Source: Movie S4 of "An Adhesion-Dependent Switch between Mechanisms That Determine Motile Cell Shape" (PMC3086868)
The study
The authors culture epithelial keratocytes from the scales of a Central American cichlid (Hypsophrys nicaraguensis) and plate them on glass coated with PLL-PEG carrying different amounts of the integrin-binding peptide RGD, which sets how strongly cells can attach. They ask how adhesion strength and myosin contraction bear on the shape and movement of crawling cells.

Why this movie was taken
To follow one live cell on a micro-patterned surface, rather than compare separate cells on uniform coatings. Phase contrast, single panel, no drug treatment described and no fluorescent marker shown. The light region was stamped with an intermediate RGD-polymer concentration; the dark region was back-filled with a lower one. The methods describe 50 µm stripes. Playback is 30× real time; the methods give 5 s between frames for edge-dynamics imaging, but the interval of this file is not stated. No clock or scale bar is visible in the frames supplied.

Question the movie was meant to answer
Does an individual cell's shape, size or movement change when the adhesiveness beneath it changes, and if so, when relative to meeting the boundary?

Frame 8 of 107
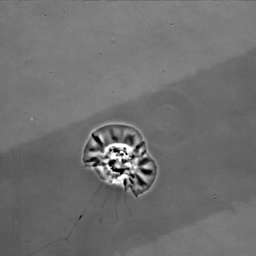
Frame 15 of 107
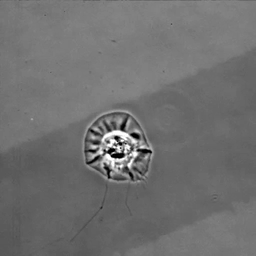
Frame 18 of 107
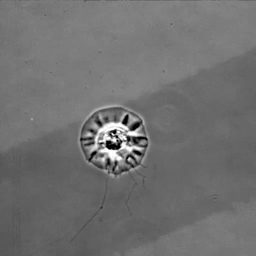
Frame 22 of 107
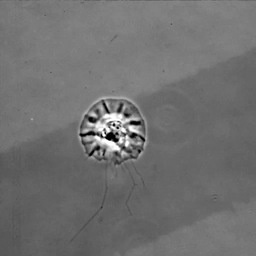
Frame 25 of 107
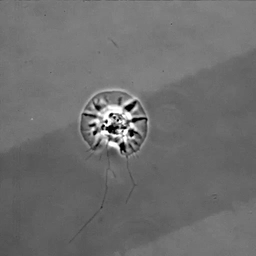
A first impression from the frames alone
The rear opens into a two-winged shape three times, and only the third opening lasts. Seen: the rear collapses to the cell body around frames 4-10, leaving a short-lived crescent wholly on low RGD, and the cell then rounds up again by frames 15-19. A second rear notch between two corners opens at frame 25 and closes by frames 28-30. A third opens around frames 37-40 and the cell stays a fan. Inference: weak grip may allow repeated excursions toward the fan, with higher RGD stabilising the shape rather than triggering it. This would be a bistable or excitable shape switch, which a simple round-to-fan account does not show.

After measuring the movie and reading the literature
Cell rear notches twice before the lasting fan
One crawling fish skin cell on a weakly sticky surface pulled in part of its rear edge twice and filled it back in, then widened gradually into a lasting fan as most of it moved onto a stickier stripe.

First, what could not be tested. The claim of a switch stabilised by RGD needs opening lifetimes in many cells at known RGD, and a myosin marker. Neither exists here: there is one crossing cell and three events. The nearest available test, a uniform low-RGD cell (Movie S2), came out against the claim.

A fish keratocyte crawls from a weakly adhesive stripe onto a stickier one. The three rear openings are real (3 of 3), with no splice or duplicate among them. Against a rounded baseline of 2.6 ± 1.1 px, rear depth reaches 6.9 px at frame 3 and 6.1 px at frame 25, and stays raised from frame 37.

They are not three tries at one shape. The first starts at the lower-left flank and leaves a lopsided, diagonal cell whose aspect ratio goes 1.17, 1.38, 1.02; its depth dips to baseline midway. The second is a brief local notch, aspect ratio 1.01 to 1.11. In the third the cell is already widening by frames 31-32, just over half on the sticky stripe, with the rear still closed. Area (+36%) and aspect ratio (to 1.71) then climb without a jump above 0.063 per frame. The fan lasts but is not steady: aspect ratio falls back to 1.45.

In Movie S2 the low-RGD cell keeps an open rear in 32 of 32 sampled frames. So in that cell higher RGD was not needed. It is one cell, with one wing ragged around frames 32-38, and I did not confirm that its RGD dose matches the dark stripe. It also shows no refilling, which speaks against my own view that low grip generally produces such cycles. The order of events in Movie S4, two refilling and one lasting, does fit the first reader's idea; it is simply too few.

I favour local retraction of a weakly held rear followed by gradual spreading (about 68%). The shapes and order are seen; the cause is inferred. A turn may explain part of the first opening.

The paper plots most of this. Figure 3 is this cell: panels D and E show the early rise and reversal, and the 130 s image in A shows the second notch. The text discusses only the lasting increase. Figures 2 and S2 show variable low-adhesion edges and aspect ratios, although the text calls the latter slight. Text S1 gives one stable fan-like shape at low adhesion.

Related papers I opened cover stiffness-dependent shape (PMC5039689) and modelled bistability or stick-slip (PMC5206284, PMC3669322). What is left as new is a small description of one published trace.

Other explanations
1. Bistable or excitable round/fan switch stabilised by higher RGD (first reader), about 12%. For: return to round after opening 1; 2 of 2 openings on mostly low RGD refill and 1 of 1 on mostly higher RGD lasts, which is the predicted order but n = 3 in one cell. Against: no snap (AR rises at most 0.063 per frame, though a slow switch would look similar); opening 2 barely changes AR; the third fan widens before the rear opens; the uniform low-RGD S2 cell keeps an open rear in 32 of 32 sampled frames (AR about 1.3-1.65), so higher RGD is not required in that cell. Limits: one cell, its right wing is small or ragged around frames 32-38, and I did not establish that the dark stripe in S4 carries the same RGD dose as S2. This weakens but does not exclude the switch.
2. Opening 1 is a turn: a flank retracts as the cell swings from a diagonal axis to moving up the image, about 13%. For: diagonal axis, one-sided start, dent opposite. Against: does not explain the centred notch at frame 25.
3. Retraction-fibre release causes each notch, about 6%. For: rear fibres change around frames 7-10 and 24-25. Against: many remain attached; timing not tested.
4. Segmentation or imaging artefact, about 1%: visible in raw frames and in published Fig. 3A.

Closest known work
Nearest: PMC3086868 (source, opened): the same cell in Fig. 3. Left over: only the explicit description that the early openings are unlike each other and that widening precedes the third.
PMC5039689 (opened at passages): keratocytes rounded on soft, fan-shaped on stiff matrix; weak adhesion cannot resist contraction. Same grip/shape relation; stiffness rather than RGD, no repeated rear openings in the passages read.
PMC5206284 (opened at passages): model of bistable stationary/moving lamellipodial fragments. Same two-state idea; here the cell moves throughout.
PMC3669322 (opened at passages): model with adhesion-dependent stick-slip and shape oscillations, adhesion steps and stripes. Similar geometry; a model, not this transient.
PMC5705165 (abstract only): keratocyte shape and turning model, relevant to the turning rival.
PMC2064840: tried, not in the open collection, not used.

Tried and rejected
Raw concavity over the whole outline was noisy (baseline up to 6.5 px from fibres), so I smoothed the outline and used the rear half. A first script returned nothing and was replaced. Areas are slightly large because the outline includes the halo. Solidity was too blunt. Movie S2 segmentation was approximate (AR outlier 2.17), so S2 rests on viewed frames and AR printed every third frame; the same rear-depth measure was not run on S2, S1, S3 or S5. No periodicity is claimed from three events. The S2 comparison was called decisive in my first draft; that was too strong and is withdrawn.

